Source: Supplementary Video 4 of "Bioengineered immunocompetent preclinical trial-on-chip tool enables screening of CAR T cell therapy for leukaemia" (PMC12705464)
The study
The authors build a microfluidic chip modelling human leukaemia bone marrow, with human vessel-forming, stromal and marrow immune cells and leukaemia cells in fibrin gel. They infuse CAR T cells (T cells engineered to recognise a tumour antigen, here CD19) through the central opening and study their behaviour.

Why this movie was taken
To follow CAR T cells from a healthy donor live and in 3D; a companion movie uses patient-derived cells. Green: vessel-forming HUVECs expressing VE-cadherin-GFP. Yellow/orange: K562-meso-19-mCherry leukaemia cells, engineered to express CD19. Red: CAR T cells, DiD dye according to the caption (the main text says mCherry). Single panel, 3D confocal rendering in a box outline, 20× objective. One frame per 5 min, stated as within 14 h; the file has 181 frames, which would be about 15 h. No clock or scale bar is visible in the frames supplied. Time since infusion and exact CAR design are not stated for this movie.

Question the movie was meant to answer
How do the CAR T cells, leukaemia cells and vessel cells behave over time, and where are the T cells relative to the other two?

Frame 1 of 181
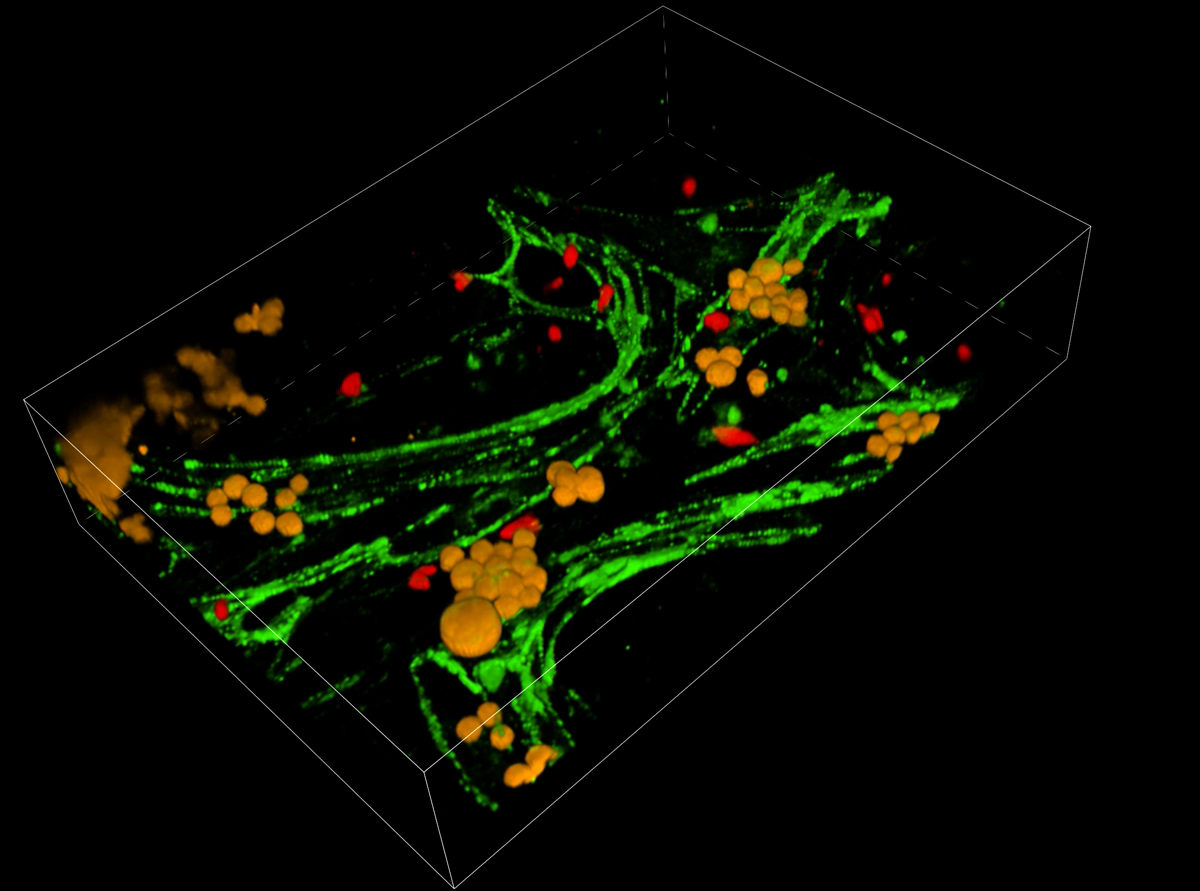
The chip rebuilds a leukaemic marrow niche: endothelial cells line vessels in fibrin, supported by stromal and marrow immune cells that carry no label here. VE-cadherin-GFP marks the junctions where endothelial cells grip one another, so the beaded parallel lines trace elongated cells joined into branching vessels. The K562 cells express CD19. When a CAR binds it, a T cell normally stops, forms a tight synapse and delivers perforin and granzymes, which kill the target by lysis or apoptosis. K562 cells carry little MHC class I, so recognition should depend mainly on the CAR. The movie tests whether T cells crawling through this tissue find, engage and clear their targets, and whether the vessels survive.

At the start the leukaemia is established and looks largely intact, with smooth, round cells packed in clusters beside and between vessels, probably grown by local division. One giant cell may be polyploid or swollen. Roughly fifteen CAR T cells are scattered and outnumbered. Several are elongated or irregular, as crawling T cells are, though one frame cannot show movement. Some lie along vessels, and one appears to touch the largest cluster. Whether any T cell is inside a vessel, or any contact is a synapse, cannot yet be told.

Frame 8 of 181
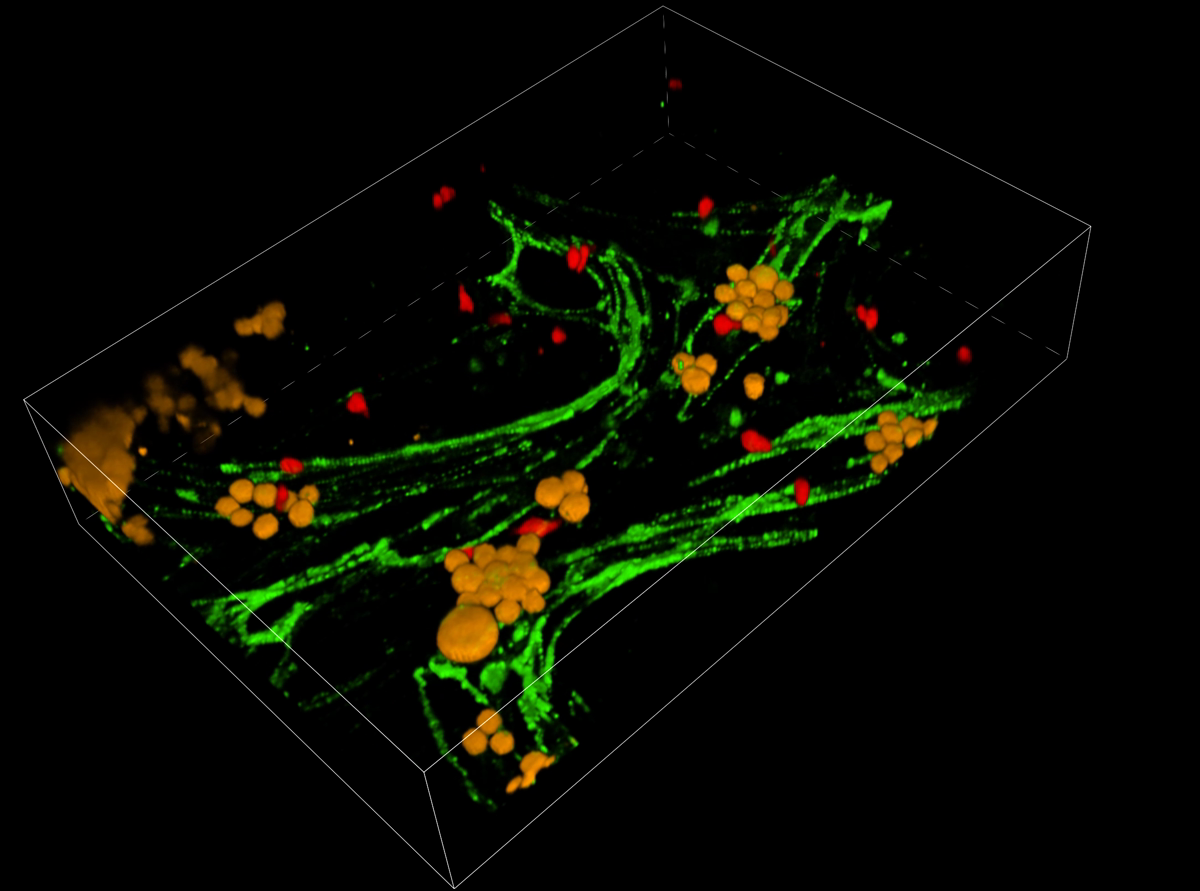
The CAR T cells are now clearly searching the tissue, and some have stayed at leukaemia cells. Over about 35 minutes, one T cell leaves a vessel branch, crosses several leukaemia-cell widths and wedges into a loose K562 cluster, where it stays over the last few frames. A second crawls along the neighbouring vessel at about one leukaemia-cell width per 5 minutes and passes the same cluster without stopping. Another closes on the largest cluster and tucks in against it, while T cells already beside that cluster and the upper one hold their place. In the cells that stay, this shift from fast, actin-driven crawling to holding still is what CAR binding to CD19 would cause, though crowding or trapping could also slow them.

Not every meeting is with a target: one T cell follows the vessel loop to join another T cell there. The K562 cells shift within their clusters but remain smooth and intact, so no killing is visible yet. In other systems, death often lags contact by tens of minutes or more. VE-cadherin junctions stay continuous, without evident vessel damage.

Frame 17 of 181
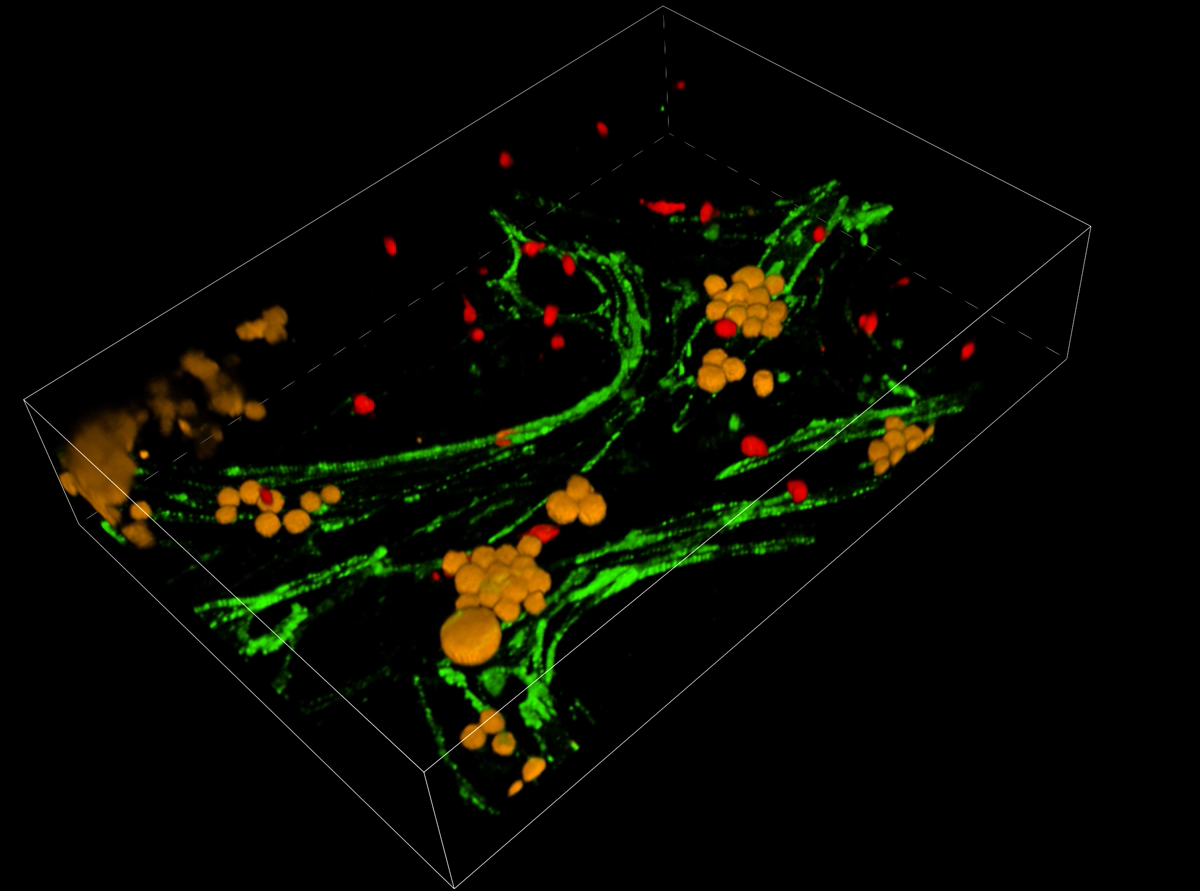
The CAR T cells are splitting into two behaviours: some remain at leukaemia cells while others keep patrolling. The T cell wedged in the loose K562 cluster stays for the full 45 minutes, shifting between its neighbours, and those against the upper and largest clusters also hold, consistent with CAR-CD19 adhesion. The T cell that passed the loose cluster never pauses: it crawls about eight leukaemia-cell widths farther along the vessel, partly overlapped by VE-cadherin signal at the end. It probably follows the vessel surface as a track, though entry into the wall or lumen cannot be excluded.

T cell-T cell meetings can also last: the pair at the vessel loop stays together for a little over half an hour before drifting apart. More T cells are visible beyond the loop, more likely migration than division this quickly. At the largest cluster, one T cell emerges, then dwindles to small remnants, either fragmenting or slipping behind its targets. K562 cells shift position without clear lysis, so stable contact has not yet produced visible killing.

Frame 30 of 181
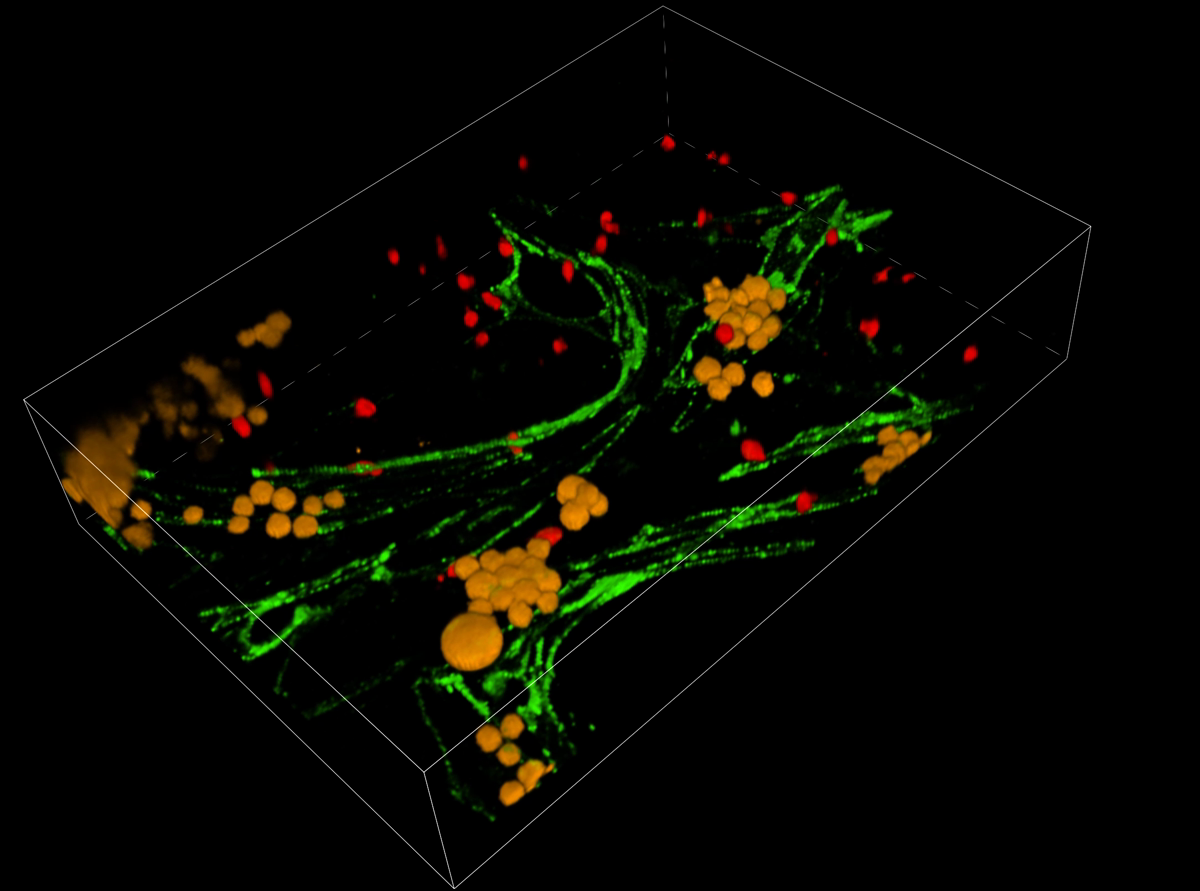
The CAR T cells are showing that contact can be long yet reversible. The T cell in the loose K562 cluster keeps probing between neighbours, then leaves after roughly 40 more minutes as a second T cell arrives. The two meet at the nearby vessel end, and one elongates and crawls along the vessel. All the K562 cells they leave behind are still round, so this contact ended without visible killing, perhaps because signalling was too weak or death is delayed.

T cells at the upper and largest clusters hold for the full 65 minutes, as a stable synapse would. In the upper cluster, a K562 cell at the edge becomes lumpy late on. This could be early apoptotic blebbing, but the held T cell is not clearly touching it. The vessel-associated T cell has stalled under the VE-cadherin signal, perhaps lodged in or against the wall.

Visible T cells rise from about 24 to over 30, mostly around the loop and beyond, probably by immigration, and two newly reach the large leukaemia mass. The vessel junctions remain continuous.

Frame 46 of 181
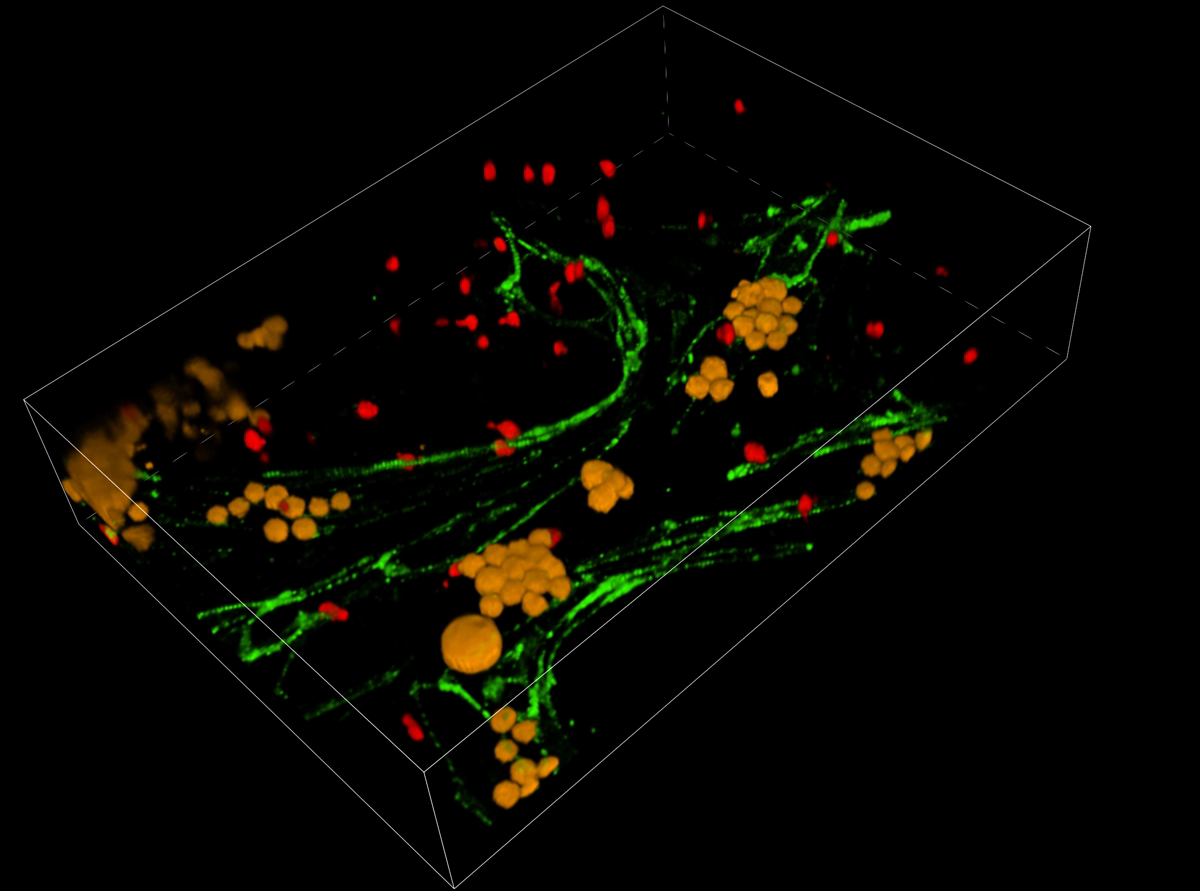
The CAR T cells are mostly prolonging existing contacts while new ones reach the leukaemia. Those at the upper and largest clusters keep their places for another 80 minutes, and one tucks deeper behind its K562 neighbour. Such persistence fits CAR-CD19 adhesion, but no clear killing follows. The loose cluster still has about nine round K562 cells, and a new T cell overlaps it at the end. Another slips beneath the large leukaemia mass.

The suspected apoptosis in the upper cluster remains unproven: the lumpy cell becomes indistinct about halfway through as the cluster compacts, so it may have died, rounded up or turned out of view.

The elongated vessel-associated T cell advances briefly, then stalls. The one lodged farther along stays put and is joined late by a wandering T cell, so vessels probably retain T cells through adhesion as well as guide them. Elsewhere, T cells gather beyond the loop and two elongated newcomers appear near the lower vessels, consistent with continued immigration. VE-cadherin junctions shift locally, but the main vessels remain continuous.

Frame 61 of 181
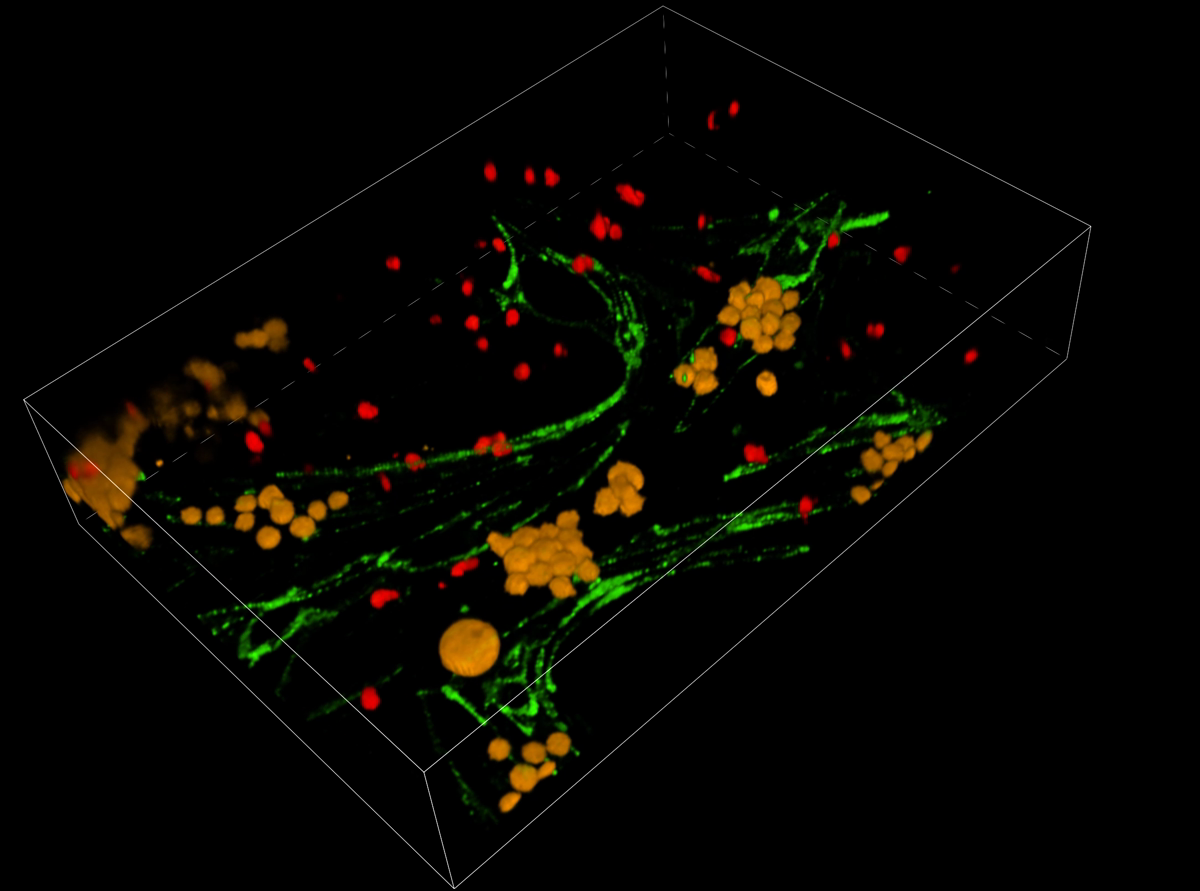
Long CAR T cell contacts are ending without visible target death. At the central K562 cluster, the T cell on its vessel-facing edge stretches but stays nearly in place while the cluster shifts away, opening a gap late in these 75 minutes. The cluster's other T cell disappears behind it or leaves. This weakens my earlier synapse reading for the edge cell: it may have been anchored to the vessel or matrix rather than to CD19. The T cell under the upper cluster still holds, so CAR adhesion remains plausible there.

Patrolling continues. One T cell runs out along the main vessel and returns to its neighbour, another passes the upper cluster without stopping, and a third newly overlaps the large leukaemia mass. Near the lower vessels, one T cell briefly becomes two-lobed, then a smaller body separates and is lost, fitting an encounter better than proven division.

The loose K562 cluster spreads, with about ten cells still round. Bright VE-cadherin now covers only about 30% of its starting area. It has faded smoothly in every part of the field since the first frame, which points to bleaching more than to junction loss at the loop; the main vessels persist.

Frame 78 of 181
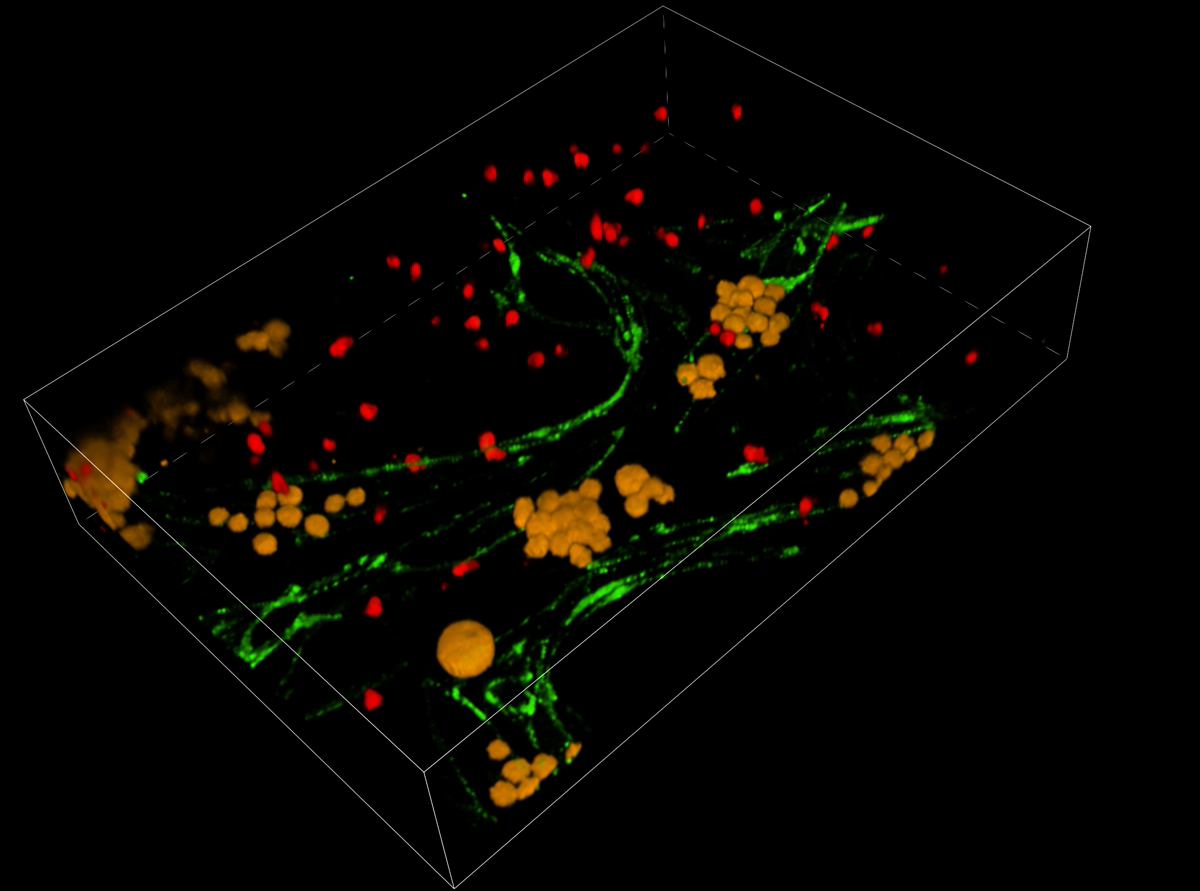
The leukaemia shows its first clear single-cell death, and a CAR T cell has been close enough to have caused it. The solitary K562 cell below the upper cluster keeps its shape and brightness for almost an hour, then is lost within one 5-minute step, at about 6 h, leaving only faint flecks where it stood. Membrane rupture would release cytosolic mCherry that fast, and the residue argues against the cell moving away. A T cell came within about a third of a cell width roughly 50 minutes earlier and moved on, so a delayed hit is plausible. In other systems, cytotoxic T cells deliver sublethal hits in passing (PMC8410835), but here the hit itself is unseen.

That visitor probably becomes the second T cell at the upper cluster, where both stay, as CAR-CD19 adhesion would predict, while their neighbours remain round. By contrast, the central cluster drifts about two cell widths farther from its former edge T cell, which supports vessel or matrix anchoring.

About two-thirds of all T cells now stay fixed for half an hour or more, mostly away from K562 cells, while newcomers continue to appear beyond the loop, probably by immigration. The main VE-cadherin-lined vessels persist.

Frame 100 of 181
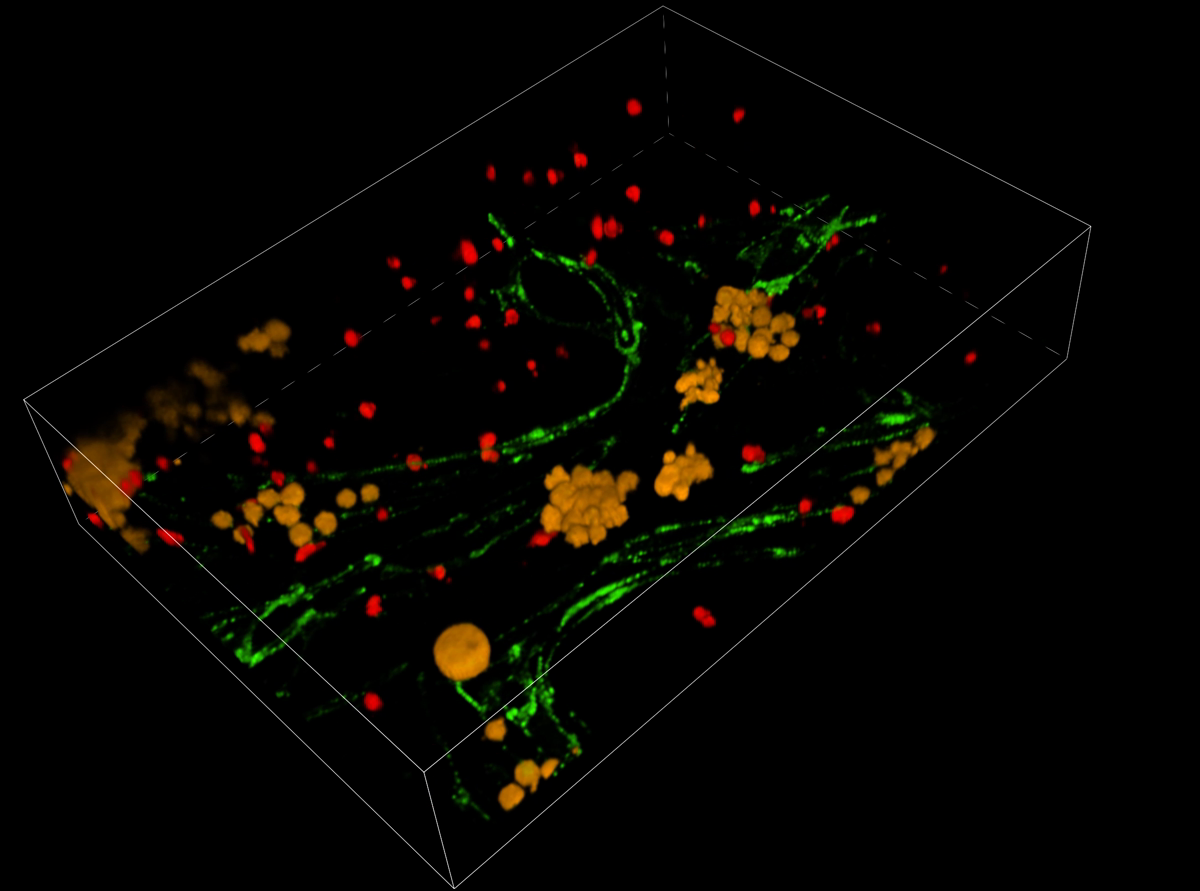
The leukaemia is now showing multicellular damage, with changes that look like apoptosis. In the small cluster below the upper one, round K562 cells become lumpy from about half an hour in and shrink into knobbly lobes; part of the upper cluster roughens soon after. The group beside the central cluster follows, still smooth early on and irregular by the end. In apoptosis, caspases drive actomyosin contraction that blebs the membrane, and mCherry retained in the lobes would fit that better than immediate lysis.

CAR T cells still hold the upper cluster's edge, near the first damaged group, so CAR-triggered killing is plausible. Yet no T cell visibly grips the group beside the central cluster: delayed death, hidden contacts, cytokines or phototoxicity could contribute. Two T cells pass the lowest cluster within about 15 minutes and leave its cells whole, so those encounters were too brief or too distant to kill visibly.

Elsewhere, a T cell moves from the vessel to the central cluster and stays, and elongated T cells reach the loose cluster, whose cells remain round. Another crawls out past the lower vessel, stretches, then contracts into two rounded lobes and stops, perhaps arresting or starting to die. The main VE-cadherin-lined vessels persist.

